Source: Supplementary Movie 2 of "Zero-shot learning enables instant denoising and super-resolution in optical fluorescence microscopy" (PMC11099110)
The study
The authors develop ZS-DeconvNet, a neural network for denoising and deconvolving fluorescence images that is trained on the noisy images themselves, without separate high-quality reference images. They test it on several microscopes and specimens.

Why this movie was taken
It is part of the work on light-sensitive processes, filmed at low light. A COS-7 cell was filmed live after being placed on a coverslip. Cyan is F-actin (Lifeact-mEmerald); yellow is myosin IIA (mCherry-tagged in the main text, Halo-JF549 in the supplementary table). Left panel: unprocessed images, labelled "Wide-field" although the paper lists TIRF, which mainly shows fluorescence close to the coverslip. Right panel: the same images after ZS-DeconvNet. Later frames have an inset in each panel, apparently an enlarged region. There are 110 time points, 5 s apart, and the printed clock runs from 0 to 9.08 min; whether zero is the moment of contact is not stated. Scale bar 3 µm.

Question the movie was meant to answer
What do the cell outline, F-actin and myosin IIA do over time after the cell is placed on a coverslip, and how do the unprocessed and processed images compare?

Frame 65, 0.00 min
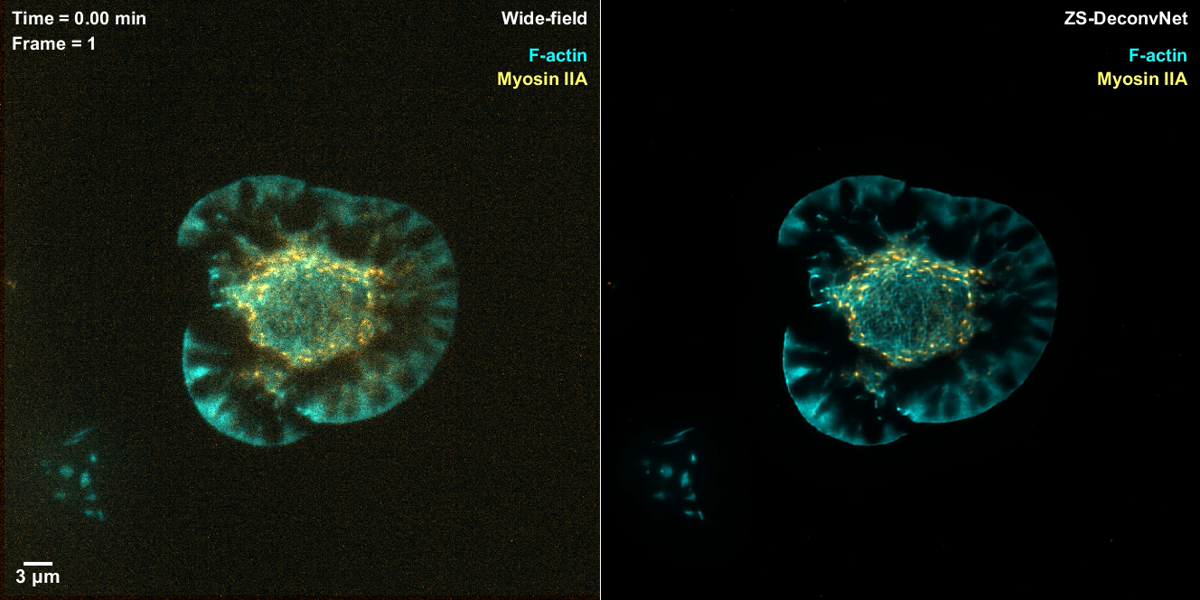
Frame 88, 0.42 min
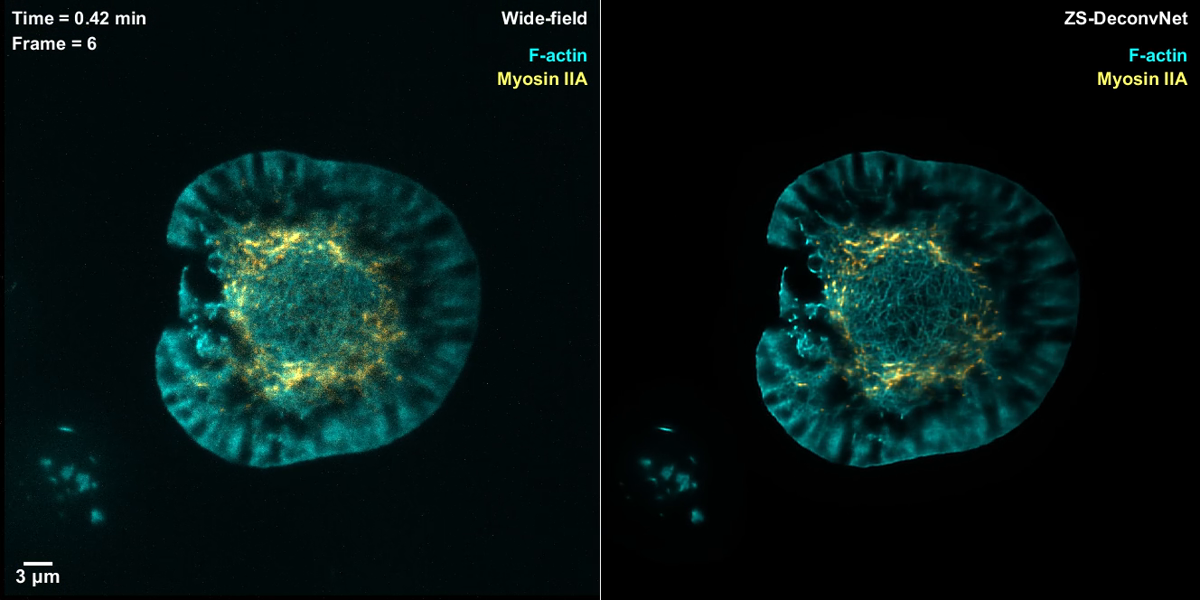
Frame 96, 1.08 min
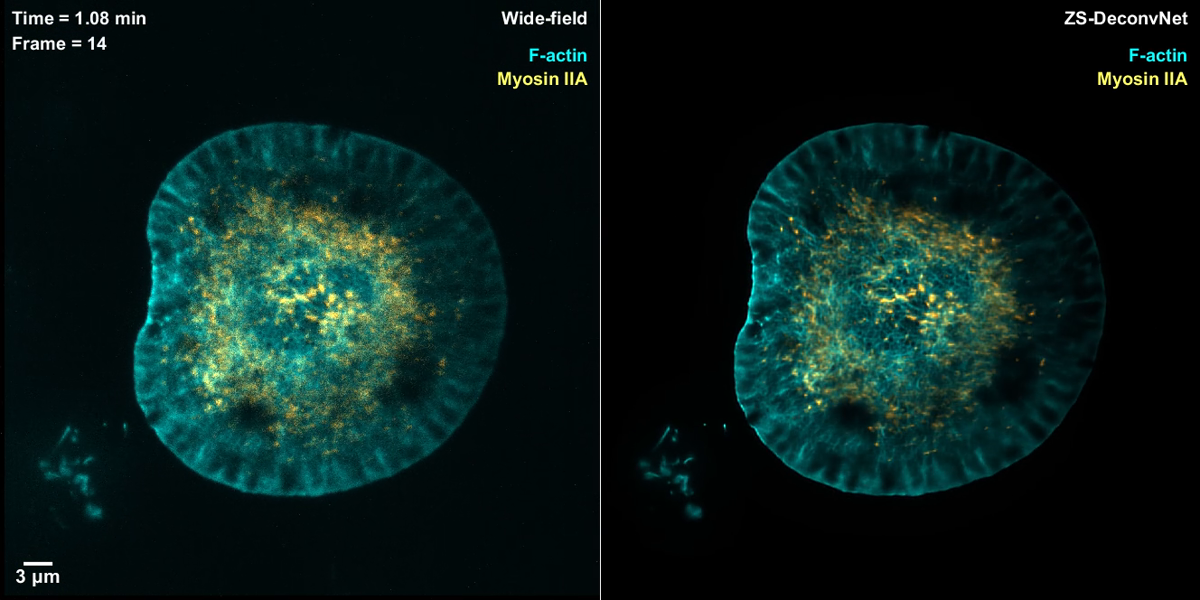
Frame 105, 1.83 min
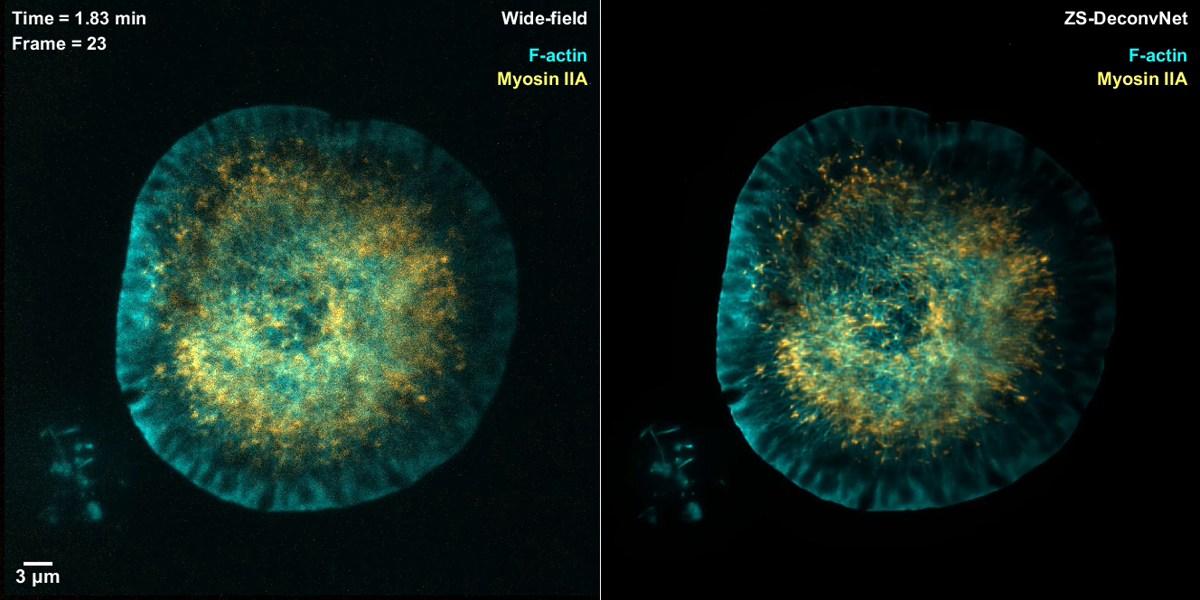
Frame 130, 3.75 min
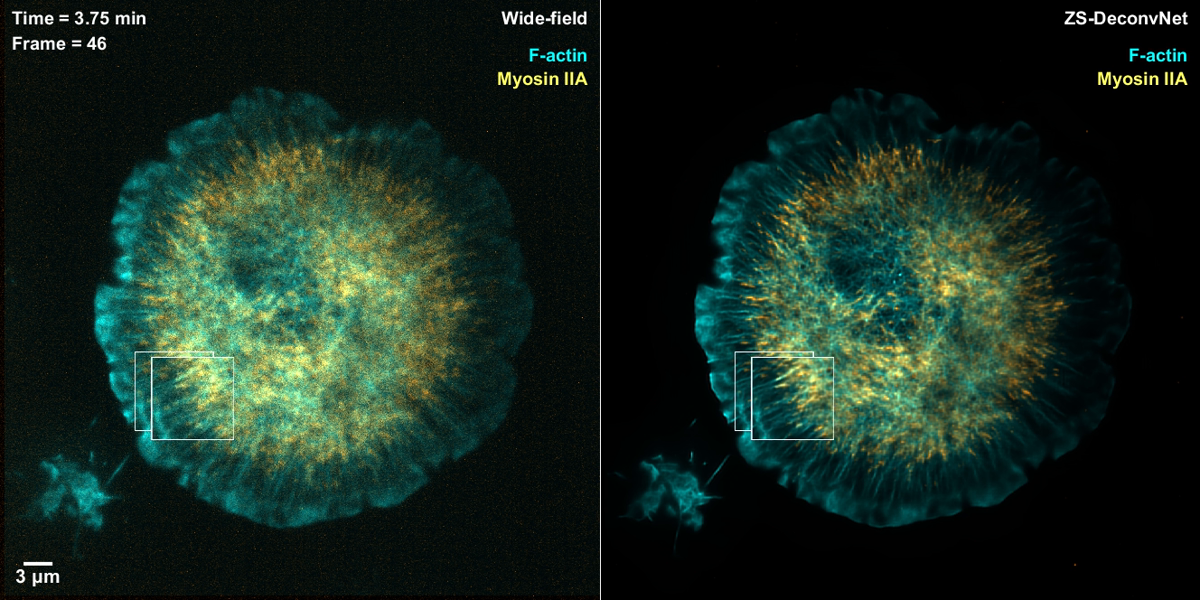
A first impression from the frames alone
The sector that fails appears marked minutes earlier by a recurrent lagging notch. Frames show a notch at the top at 0 min, sealed by 0.42 min, visible again by about 1.8 min, and still a cleft beside the top lobe at 3.75 min. The contact loss from about 5 min starts there, whereas the base notch and the much larger flank gap closed and stayed closed. If this is the same material site, a weakly adhering place is remembered through the whole spreading phase. That memory is inference and rests on one cell.

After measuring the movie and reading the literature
Cell edge stalled early where it later lifted
In one spreading cell (one event), the stretch of edge that first lost contact at about 5-6 minutes had already stopped advancing beside a cleft that opened at about 1.1-1.4 minutes, but that cleft is not the notch seen at time zero, which had closed and lay next to it.

What cannot be shown comes first: this is one cell and one loss event, no other movie could test it, and there is no adhesion marker. Whether early stalling predicts contact loss in general is untested.

A cell placed on a coverslip spreads as a disc, and between about 5 and 9 min a sector at upper right disappears from the TIRF image. The first reader proposed that a notch marked this sector from the start, closed and returned. I measured the margin and its depth below the convex outline for all 110 time points.

The claim of memory from time zero fails. The notch at 0 min (85°, 0.5-0.7 µm) fell to about 0.2 µm by 0.50 min and was then undetectable for half a minute. A rim cleft is still seen near its place, x 308, when the second notch opens from another cleft at x 331, 2.5 µm away (the first was not detected in two frames between). The sector advanced faster than the median until 1.42 min, and early notches as deep occurred in 28-48% of windows. The flank also dips again, to 1.07 µm at 3.75 min, so other gaps did not simply stay closed.

The later part holds for this cell. The second notch rises at 1.1-1.4 min, reaches 1.5 µm at 2.0 min and 2.6 µm at 4.67 min, and is the deepest in the unmasked margin. The edge just to its right flattens. Between 2.5 and 4.0 min, before any dimming, the later loss sector moved -0.14 to -0.37 µm against about +0.6, the lowest 3-5% of shifts in the five settings that detected the loss there; four other settings placed first loss at a dim rim or at debris. Actin dims first at 68-70°, from about 4.8 min at the rim, and the gap widens both ways. Raw and processed panels match.

The link is modest. Six to eight sites stalled and one became the loss site; before 2.5 min the sector was only in the lowest 12-19%. The likeliest account is that a cleft failed to close, the edge beside it stalled, and it released first. Poor anchorage is inferred. Myosin near the margin is high there, but deeper it is low, and a stopped margin alone could give this.

The paper does not discuss the cleft or loss. Sharply bounded protruding and quiescent regions, and late retractions, are known in spreading fibroblasts (PMC2581916). What remains new is one example of stall followed by loss at the same place.

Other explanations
Percentages overlap where rivals can coexist.
1. Weak site remembered from 0 min (first reader): about 7%. For: the two notches are 7-9° apart; the first cleft's remnant was lost in F10-11, so a link is not absolutely excluded. Against: both clefts present at 1.08 min, 2.5 µm apart; the early notch lay about 4-7 µm further in, over ground later covered by actin-bright lamellipodium; the sector advanced faster than median to 1.42 min.
2. New weak or obstructing coverslip patch met at about 1.3 min: about 25%, compatible with the main account. For: apex nearly fixed from 1.42 to 3.0 min. Against: later drift of about 2 µm and loss spreading over ground already in contact.
3. Local myosin excess pulls the edge off: about 15%, may coexist. For: near-margin myosin (0-2.7 µm) 19.5 vs median 13.4, top 4%, at 3.8-4.7 min. Against: a stopped margin would give this by itself; at 5.9-9.6 µm depth it is low, 60 vs 79.5. Direction of cause untested.
4. Coincidence of stall and loss: about 15%, given 6-8 stalled sites.
5. Artefact (focus, bleaching, network): under 3%. The gap is local and in raw and processed panels (offset 0, r 0.998); general dimming of 20-30% near 5.2-5.4 min does not make the sharp gap.

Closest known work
Nearest, PMC2581916 (opened by keyword passages; PLoS One 2008): velocity maps of whole spreading fibroblasts. Same: in about 50% of isotropic cells a 10-15 µm wide, sharply bounded region alternates protrusion and quiescence during fast spreading; in late spreading protrusion, quiescence and large-scale retraction coexist. Left as new: in one cell, a stalled region becomes the place of contact loss; the passages read do not say this, and the full paper was not read.
PMC6310885 (opened, passages): isotropic and anisotropic spreading, the latter with concave edges; no link from early concavity to later loss in passages read.
PMC2797395 (opened, passages): myosin IIA attenuates or retracts lamellipodia during spreading, including work in COS-7; no tie to an earlier notch in passages read.
PMC4167701 (opened, passages): lamellipodial cycles and filopodial adhesion maturation; different subject.
PMC8942371, PMC3086868, PMC9033267 (not opened; search openings only): general background on protrusion/retraction, adhesion strength and edge fluctuation.

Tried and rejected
- First segmentation merged a debris cell at lower left; masked later. Angles 200-235° and 295-340° excluded from rankings; hull peaks at 213° and 317° are artefacts.
- Low myosin as a marker of the failing sector (39 vs about 60): rejected, as the band was fixed in radius; at fixed depth, near-margin myosin is high.
- First stall test used 2.5-4.75 min (lowest 1.1%), which touches the start of dimming; replaced by 2.5-4.0 min, giving a weaker 3-5%.
- Automatic first-loss detection failed in 4 of 9 settings (dim right rim, debris).
- Two-centre kymographs show a gap between notches in both.
- Processed-panel depth at thresholds 12 and 20 unusable; at threshold 6 it agrees with raw.
- A shift test on one sector and one event is descriptive only.

